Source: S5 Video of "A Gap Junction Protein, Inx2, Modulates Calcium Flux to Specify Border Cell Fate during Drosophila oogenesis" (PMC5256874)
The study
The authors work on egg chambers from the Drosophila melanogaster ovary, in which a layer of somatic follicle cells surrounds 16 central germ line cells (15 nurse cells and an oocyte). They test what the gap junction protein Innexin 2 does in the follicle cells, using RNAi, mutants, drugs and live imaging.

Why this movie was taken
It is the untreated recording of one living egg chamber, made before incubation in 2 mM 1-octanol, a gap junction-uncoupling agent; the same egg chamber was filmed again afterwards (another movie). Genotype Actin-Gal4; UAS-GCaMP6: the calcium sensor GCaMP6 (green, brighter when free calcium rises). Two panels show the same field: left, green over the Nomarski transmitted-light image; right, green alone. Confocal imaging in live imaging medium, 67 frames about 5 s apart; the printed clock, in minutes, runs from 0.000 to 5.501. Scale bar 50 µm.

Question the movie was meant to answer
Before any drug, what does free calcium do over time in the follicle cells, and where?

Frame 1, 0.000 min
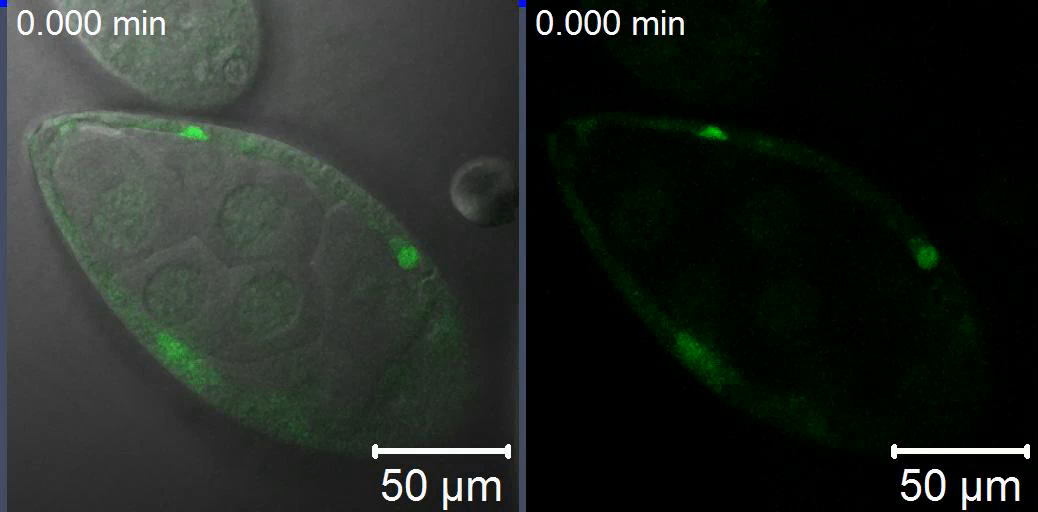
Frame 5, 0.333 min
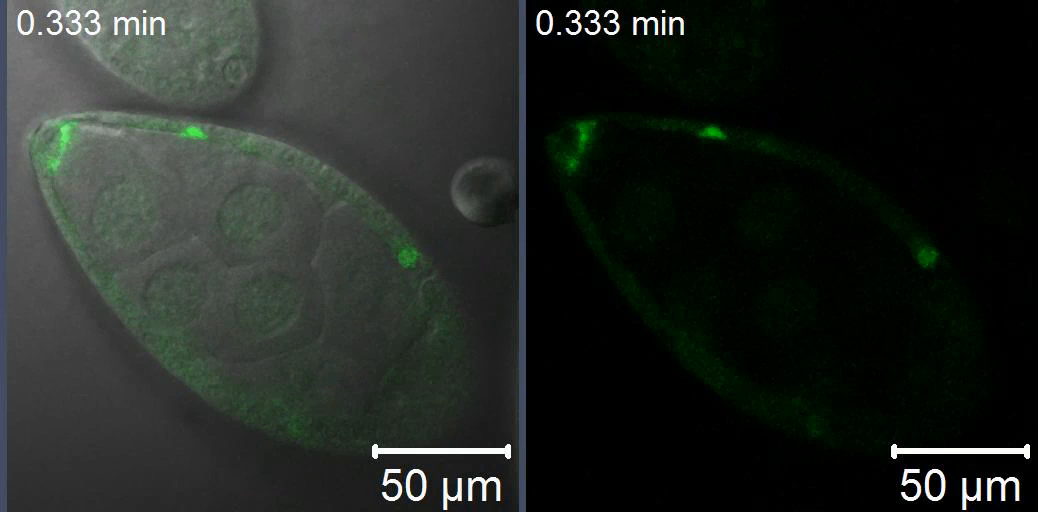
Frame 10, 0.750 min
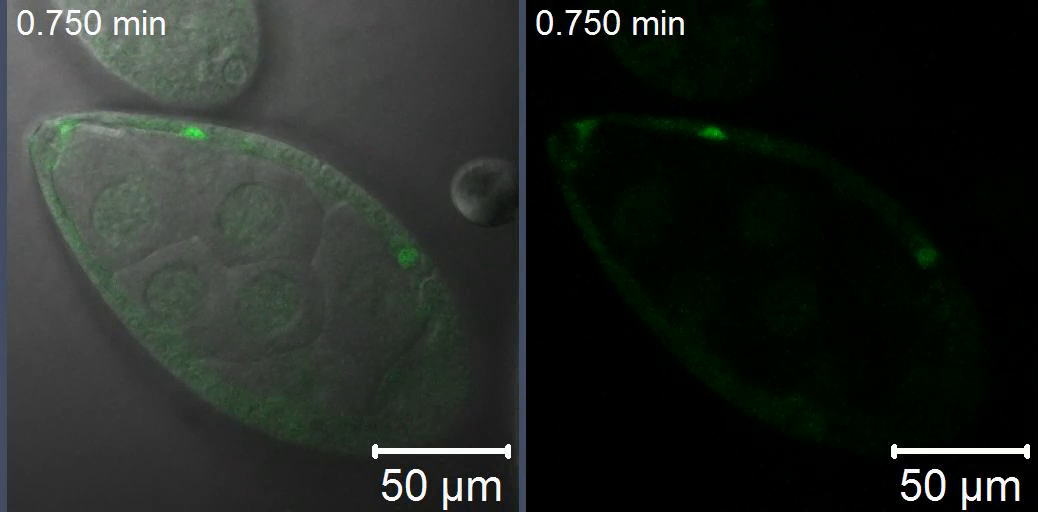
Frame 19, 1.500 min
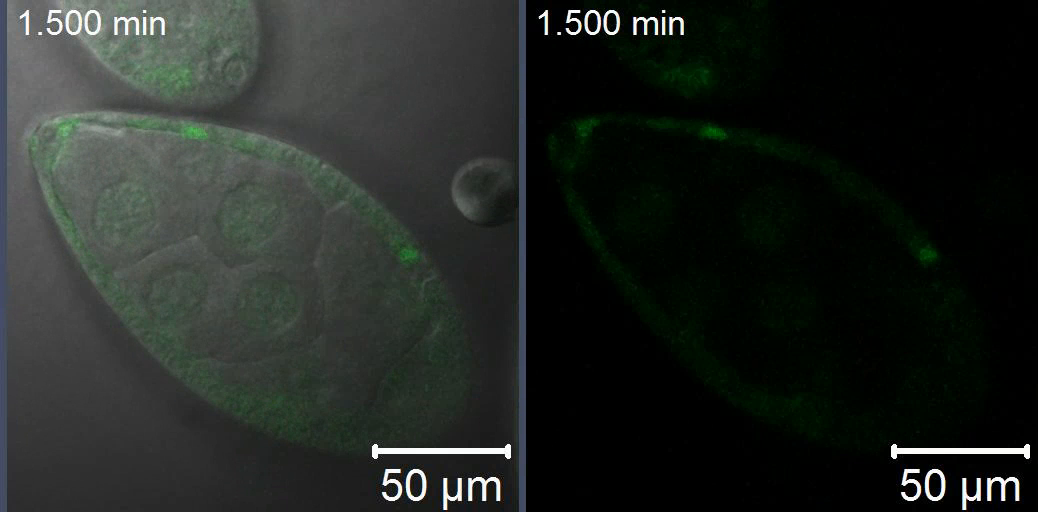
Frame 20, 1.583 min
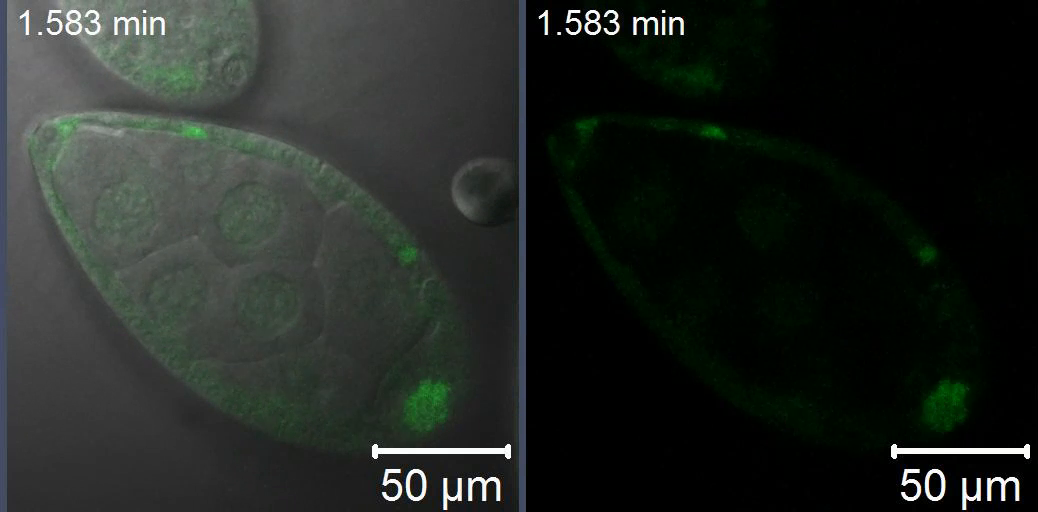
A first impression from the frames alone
Three calcium events stop at nearly the same anterior border. Seen: the flank patch at 0.000 min, the block at 4.500 min and the strong event at 5.251-5.501 min end at nearly the same anterior position, while the posterior extent differs greatly. Only a weak, brief extension past this border appeared around 4.584 min, and the last event, the largest, did not move the edge. Inference: the border may be a fixed feature such as weak gap junction coupling, a change in IP3 receptor level, or a cell-fate boundary between stretched and columnar follicle cells. Refractoriness alone explains the last stop poorly, because the core cells, which fired more strongly, were able to refire.

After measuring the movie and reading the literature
Three calcium flashes share one front edge
In one living fly egg chamber, all three calcium flashes on one flank had the same front edge to within about one micrometre, but one leaked weakly across it and only one was actually seen to spread up to it and stop, so a fixed barrier is not shown.

What could not be tested comes first. Nothing here measures coupling, IP3 receptors, cell fate or membranes, so the cause of the border is open. The one test in the same chamber, the later octanol film, has a flash on the anterior side of the border, but aligning the two films puts its edge anywhere from 67 to 80 µm. It neither supports nor refutes a shared border.

What is seen: three calcium flashes on one flank, and in 3 of 3 the bright patch has the same anterior edge. At half height it lies at 76.4-77.0, 76.8-77.1 and, once the third has spread, 77.4-77.6 µm. Other baselines and thresholds of 35-65% keep it within 75.4-79.7 µm. The field does not drift or saturate, and the resting sensor is similar on the two sides. The precision suggests a cell border, although no membrane is marked.

Several measurements speak against a fixed barrier. In the second event the next strip, about one cell wide, rose by 12-25 grey levels against about 83 inside, far above the noise of 0.27. At the start of the film, cells beyond the border were about 5 levels above their later rest while a control stretch was unchanged; they had probably just been active, and the first event may even have crossed. Only the third event is seen to advance to the edge and hold there, over three frames, and the film then ends. The posterior ends of the first two events are nearly equal, so the contrast with the rear edge rests on one event.

The best reading is an interface where too little crosses to fire the next cell. It is put at 45%. Coincidence is a strong rival at 30%, because events can end only at a few borders and all three share a core. Refractoriness is weakened, since core cells fired again within a minute, but the two groups may recover differently.

Other films do not establish the pattern. In S7 two events share an edge, but the sensor level steps there. S3 is confounded by a low-sensor strip, S12 shows no repeat, and S9 has no flank event.

The paper prints all three patches in Fig 5E and plots limited spread in another chamber in Fig 5C, but does not compare edges in the text retrieved; S5 and S7 Figs show other chambers. Limited spread set by coupling and cell excitability is modelled in the wing disc (PMC8601605). What remains new is the coincidence of one edge in three events, a small case of a known kind.

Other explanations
1. Chance, since events can end only at the few cell borders, and all three share a core: 30%. For: events 1 and 2 are almost the same patch. Against: event 3 began further back (88-104 µm at half peak) and grew forward to the same edge.
2. Refractory or depleted anterior cells: 12%. For: they were recently active before event 1 and responded weakly about 40 s before event 3. Against: core cells that fired strongly in event 2 refired in event 3; anterior cells rested over 3 min before event 2. The groups may recover differently, so it can still explain event 3, the only seen stop.
3. Fate or morphology border (stretching versus main-body cells): 8%. For: layer thickens from 7.6 µm at 62 to about 10 at 92. Against: gradual, and 68-86 µm is blurred by nurse-cell haze; one leak; no marker.
4. Edge of a sibling group joined by somatic ring canals: under 5%; from memory only, no open paper found.
5. Sensor or optical edge: under 3%; sensor is equal across the edge.

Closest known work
Nearest, PMC5256874 (source, opened): same movie, Inx2-dependent waves in random subsets with limited spread. New here: the measured coincidence of one edge in three events, and the leak. PMC8601605 (opened, passages): wing disc; PLC activity and gap-junction permeability set how far calcium spreads; same principle, other tissue, no repeated stop at one interface in the passages read. PMC8330916 (opened, passages): Inx2/Inx4 and calcium in flattening of anterior follicle cells; no border of spread in the passages read. PMC2631599 (opened, passages): innexins and oocyte-follicle dye coupling; no map of follicle-follicle coupling in the passages read. PMC4980486 and PMC8496311: abstracts only.

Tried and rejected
Drift, saturation, duplicate frames: none. Sensor loss beyond the edge: rejected. Absolute barrier: rejected by the leak. Posterior difference as a general contrast: holds for 1 of 3 events. S6 flank event as a stop at the same border from the other side: withdrawn; registration moves its edge over 67-80 µm, and image correlation disagreed between channels. First S9 count included static pixels of the neighbouring panel and was redone. First S3 and S7 curves missed the layer and were redrawn.

